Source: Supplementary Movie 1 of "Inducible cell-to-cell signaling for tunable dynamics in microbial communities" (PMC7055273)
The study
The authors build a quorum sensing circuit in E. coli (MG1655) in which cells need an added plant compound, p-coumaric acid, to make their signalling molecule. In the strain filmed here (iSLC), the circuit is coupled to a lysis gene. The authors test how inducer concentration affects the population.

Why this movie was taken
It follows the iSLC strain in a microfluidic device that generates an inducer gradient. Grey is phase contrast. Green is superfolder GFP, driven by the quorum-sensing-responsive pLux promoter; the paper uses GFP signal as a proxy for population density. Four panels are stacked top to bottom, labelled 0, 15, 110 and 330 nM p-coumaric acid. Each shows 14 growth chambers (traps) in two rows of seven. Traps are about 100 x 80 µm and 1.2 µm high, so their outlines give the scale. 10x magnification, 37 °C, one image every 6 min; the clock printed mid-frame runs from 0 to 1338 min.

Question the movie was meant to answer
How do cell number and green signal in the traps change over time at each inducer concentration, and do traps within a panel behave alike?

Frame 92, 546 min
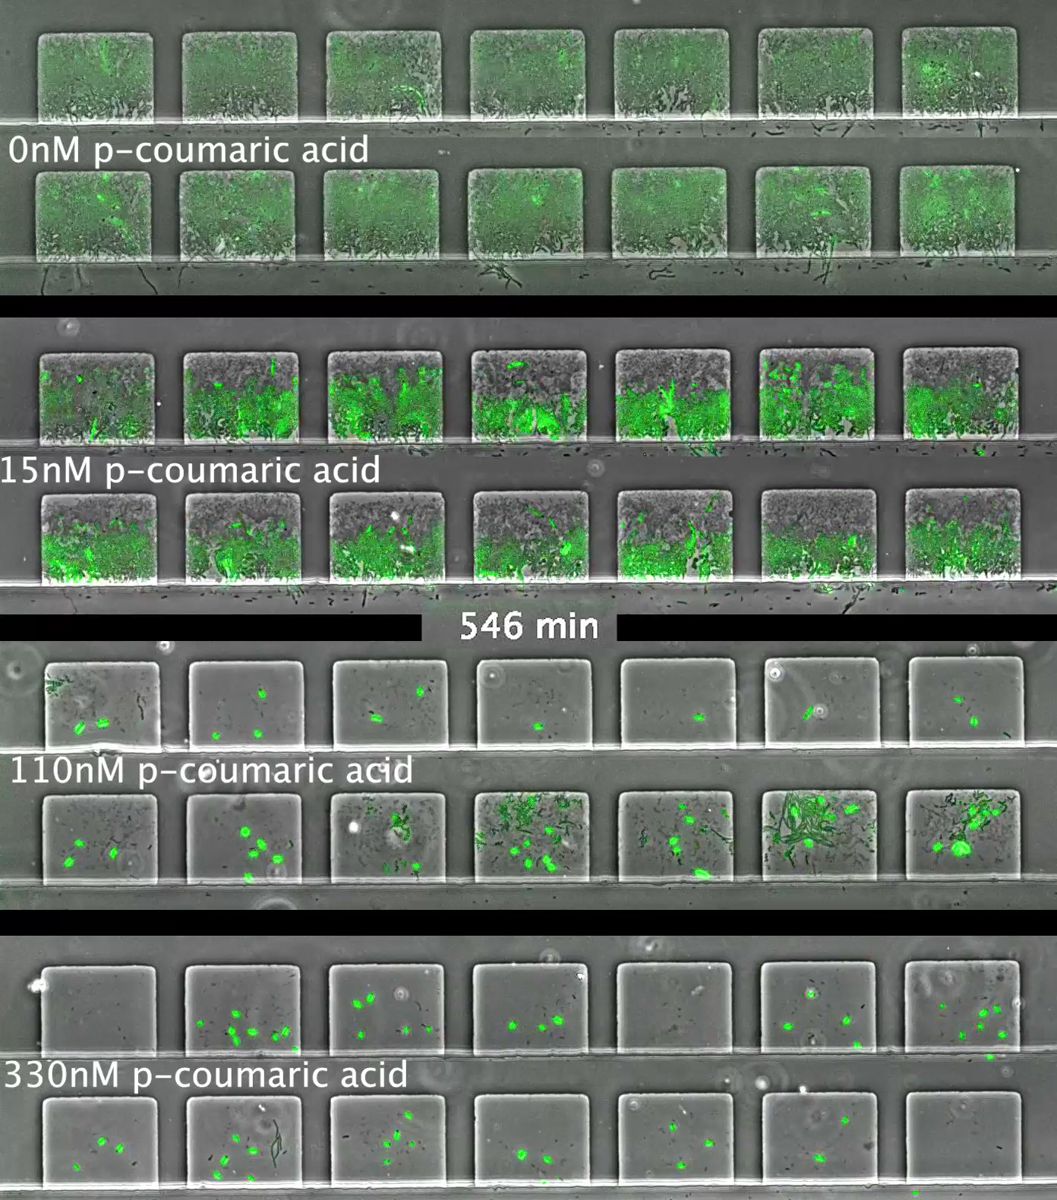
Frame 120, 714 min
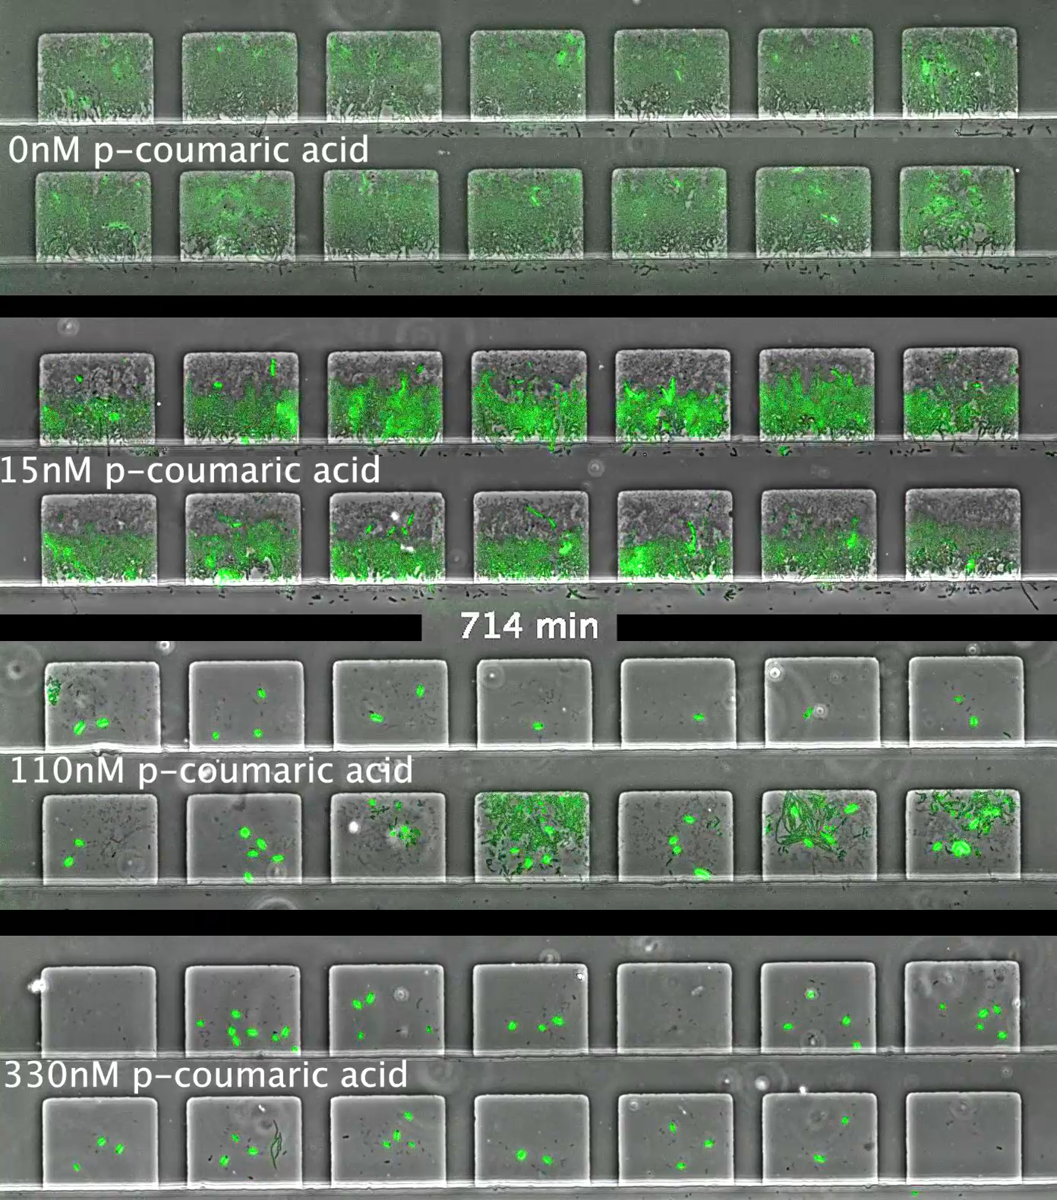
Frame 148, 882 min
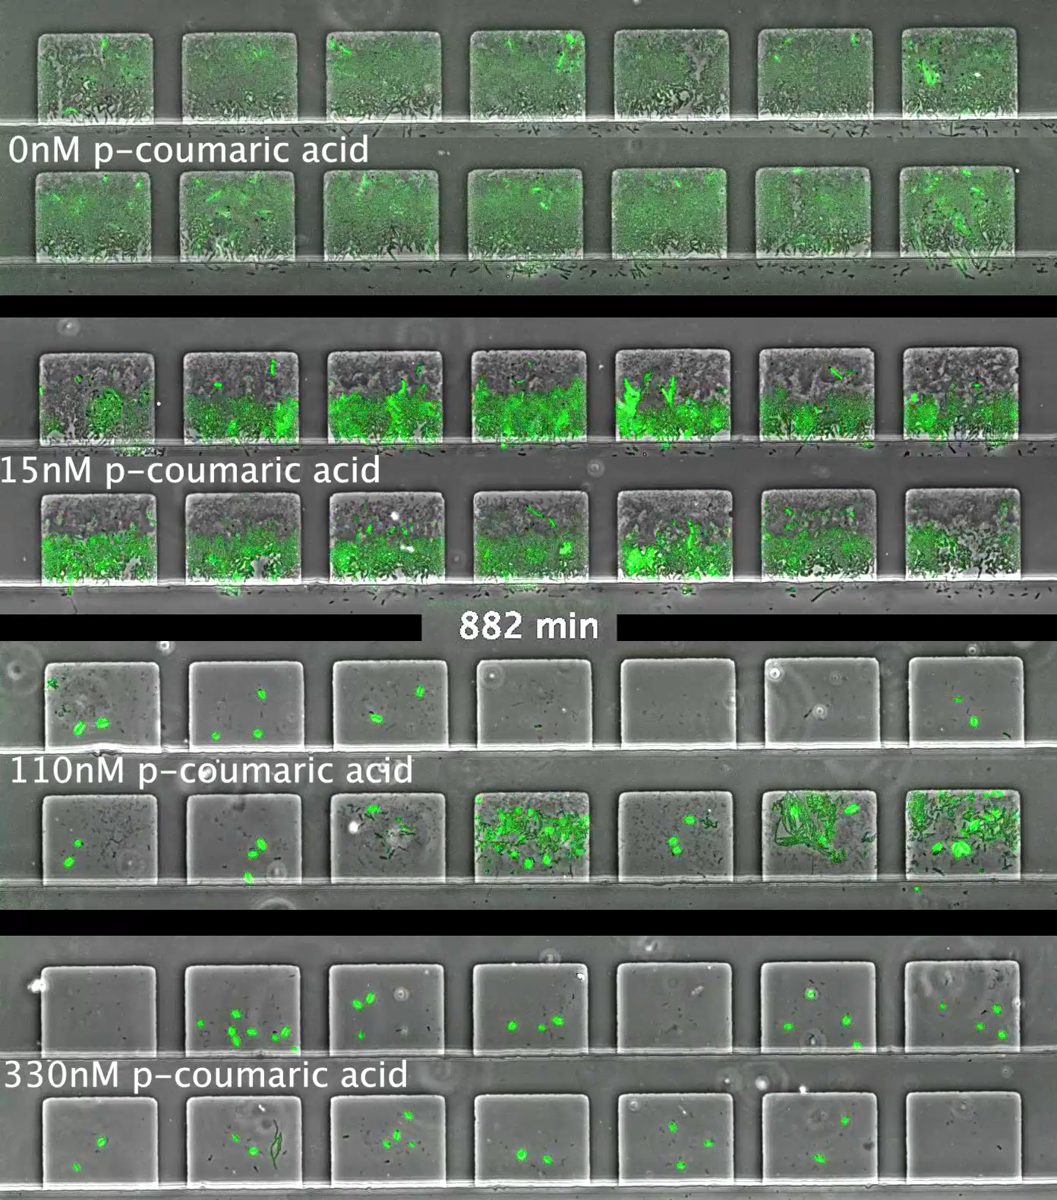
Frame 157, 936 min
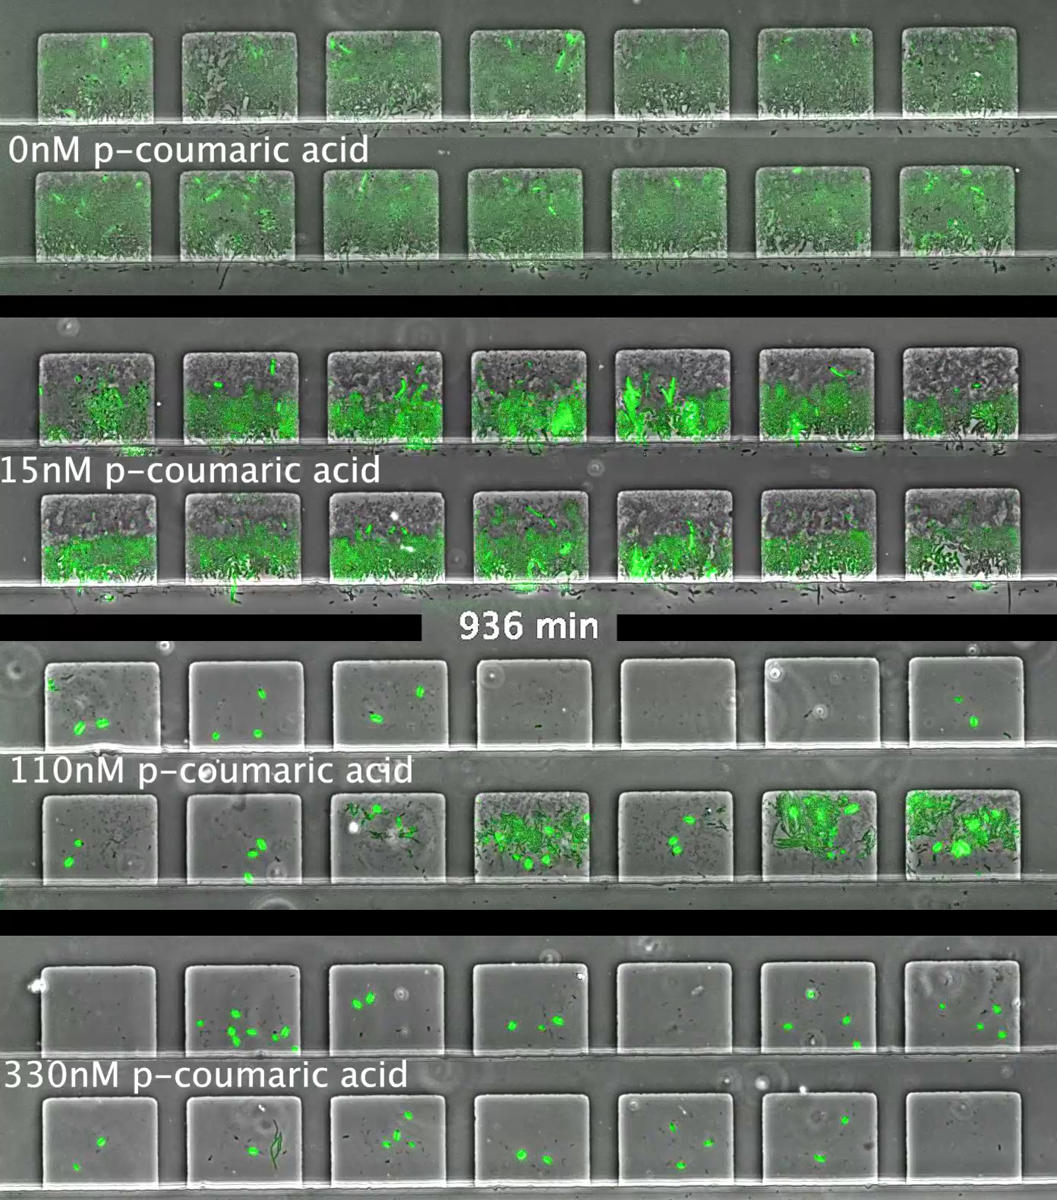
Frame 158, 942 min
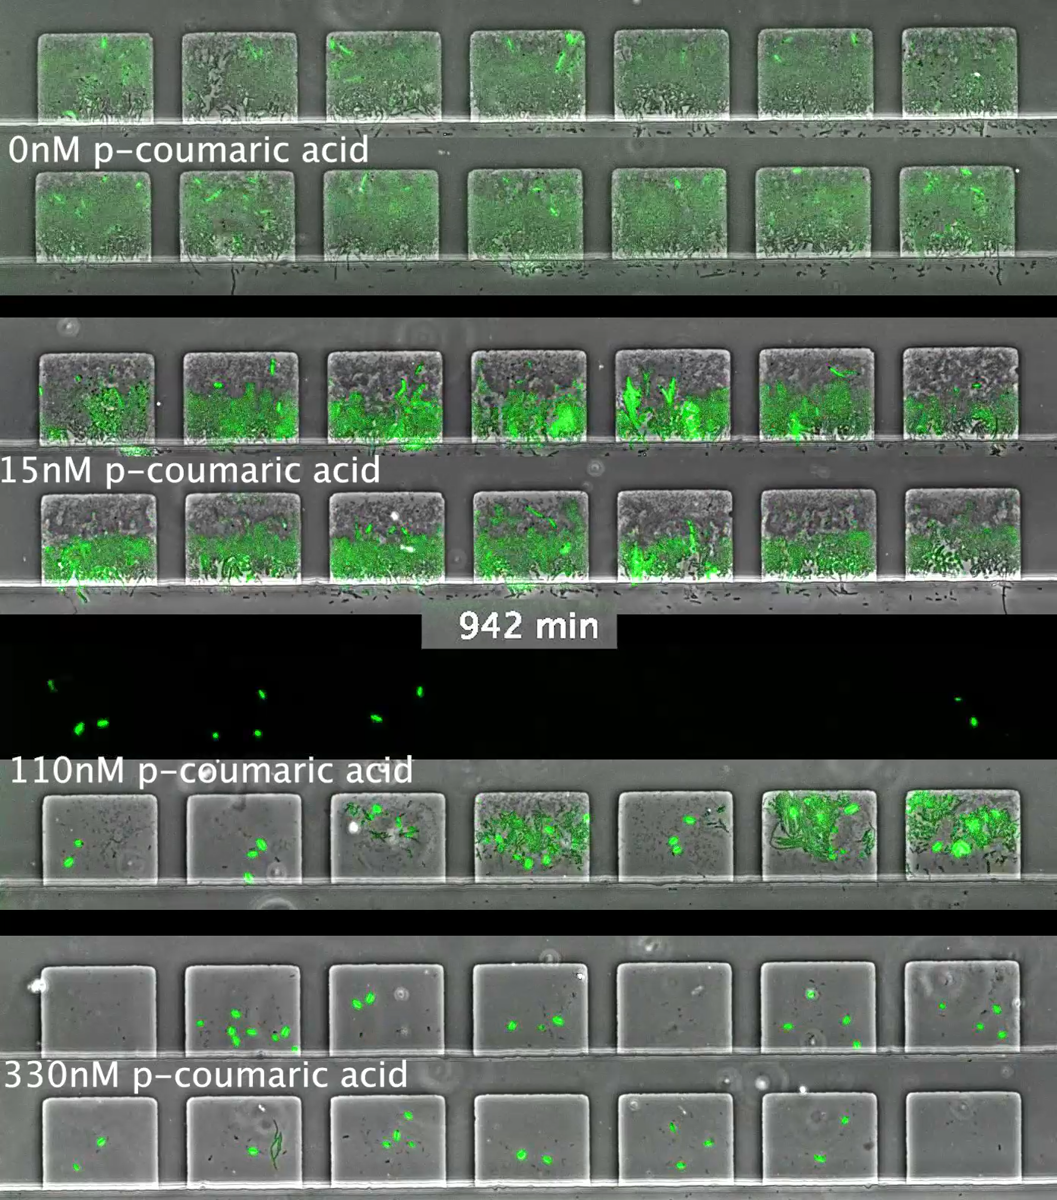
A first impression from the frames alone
Survivor refuges lie in opposite places at 15 and 110 nM. Seen: at 15 nM, living cells persist mainly in bands beside the channel and the deep halves clear. At 110 nM, rebuilding lineages sit mostly at the deep end, in deep corners or against side walls: first upper deep side, third lower deep corner, fifth lower side wall, and deep clusters in the fourth, sixth and seventh. If signal trapped at the deep end were the only reason cells die there, 110 nM survivors should also favour the channel. Inference: two filters may act. Killing is worst deep inside when the signal is population-made (15 nM). When nearly every cell is above threshold (110 nM), founders last where they are not washed out, or where walls slow growth and lysis-protein production.

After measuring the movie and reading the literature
Sparse survivors mostly lie deep, for a while
At 110 nM inducer, the few cells that outlast the first mass lysis were mostly in the deeper half of their small chambers (6 of 8 still occupied at 378 min), and in 2 of the 3 chambers that refilled the signal then shifted toward the open side; the cause was not tested.

What is not shown comes first. I did not trace single founders, compare doses at equal crowding, or separate washout from lysis. The movie has 14 traps at 110 nM, and three refill.

In this strain a shared signal made from p-coumaric acid switches on a lysis gene, in traps open on one side to a flowing channel. The first reader saw survivors near the channel at 15 nM and deep at 110 nM.

The contrast is partly confirmed. At 15 nM, activity stays in the channel half of nearly all 14 traps, behind an oscillating front. At 110 nM, mean depth as a fraction of trap length goes from 0.43 at 126 min to 0.57 at 306 min and 0.61 at 378 min; 6 of 8 occupied traps are then deep-biased, and traps l5 and u4 are not. The reader's list needs correcting: the first upper trap dies out, only lower traps 4, 6 and 7 refill, and side walls are not enriched.

Cells do not move inward on average. In 12 tracked traps, objects vanish at 0.24-0.34 per step within 16 um of the opening and 0.07-0.10 beyond 32 um; 330 nM ranks the opening highest too. Diffusion alone predicts 0.42-0.46. The measured losses give 0.56-0.59, partly circularly. Washout is inferred: ghosts are left at similar shares at all depths, so extra lysis at the opening is not excluded.

The deep position may not last. As traps l4 and l7 refilled, deep green fell (66 to 40 and 82 to 35) and channel green rose; l6 stayed deep-heavy. In Movie 2, one 15 nM trap lysed first at the deep end when crowded, then refilled from cells on a side wall at middle depth. This suggests crowding matters more than dose, but dose and crowding change together here. 

Movie 3 counts against generality: at 500 nM, 49% of 287 traps with residual green lie in the deep half, as expected without bias, and only 6 of the 16 largest late gains are deep. No other movie is a clean repeat.

The paper reports few surviving traps, averages GFP per trap and models no space. Its heatmaps show about three recovering traps at 110 nM. Fig. 4 was not opened. That founders farthest from an exit win is known from channel models. What may be new is the shift on refilling, seen in 2 of 3 traps. A test needs founder tracing and varied flow in many recovering traps.

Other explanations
1. Reader's wall-slowed growth lowering lysis protein: no side-wall enrichment; loss beyond 48 um about equal to 32-48 um; growth and lysis protein not measured. ~10%.
2. Diffusion out of the opening with equal killing everywhere: predicts 0.42-0.46 without drift, 0.41-0.43 with drift (30 steps), observed 0.57; with strong near-opening drift 0.49-0.50. Insufficient alone. ~5%.
3. Extra lysis near the opening (fresh inducer, nutrients): not excluded, ghost share is flat with depth. ~20%.
4. Positions simply those left by the first killing: against, depth rose afterwards in 10 of 12 traps. But the three refilling traps are the three with most live pixels at 126 min (l4 1788, l7 1719, l6 1417; next l5 1295), so founder number may decide which traps recover.
5. Escape mutants: l4 and l7 keep high green and shift again; no genetic test. ~5%.
6. Imaging artefact: static bright remnants persist for hours, but motion maps show the same positions. ~5%.

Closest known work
PMC10718426 (opened): model of bacteria in open microchannels; it states that with one open end the founder at the closed end remains and becomes ancestor of all, and with two open ends invasions succeed best at the centre. Same: distance from the exit decides lineage fate. Differs: crowded single lanes, pushing, no lysis or quorum sensing. What is left as new: only the shift of signal toward the channel on refilling in 2 of 3 lysis-circuit traps, cause untested.
PMC7055273 (source, opened): trap-level GFP only.
PMC13674858 (not opened; abstract): cells in open-ended channels growing toward the ends. PMC5048415 (lead from memory, not in the open collection): untested. Searches in checks showed no report of survivor position in lysis-circuit traps; six searches of titles and abstracts cannot exclude one.

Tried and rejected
Ghost counts to tell lysis from washout: share at disappearance sites flat with depth, mask covers 10-25% of pixels, so not decisive; total ghosts per live pixel were highest at the back (2.6 against 0.8-1.2 elsewhere), which shows that cells do lyse deep. Side-wall preference: not found. Movement toward the back: not found. Growth by depth: net area change shows no consistent trend. Pure diffusion: too shallow. Movie 3 dense bands as deep refuges: the eight densest are at 0.31-0.50 from the back but look static, so not founders. First Movie 3 script failed on an array-shape error, rerun in a check. Not done: single-founder tracing, 0 nM control of the live mask, equal-crowding comparison across doses; no calls remain.

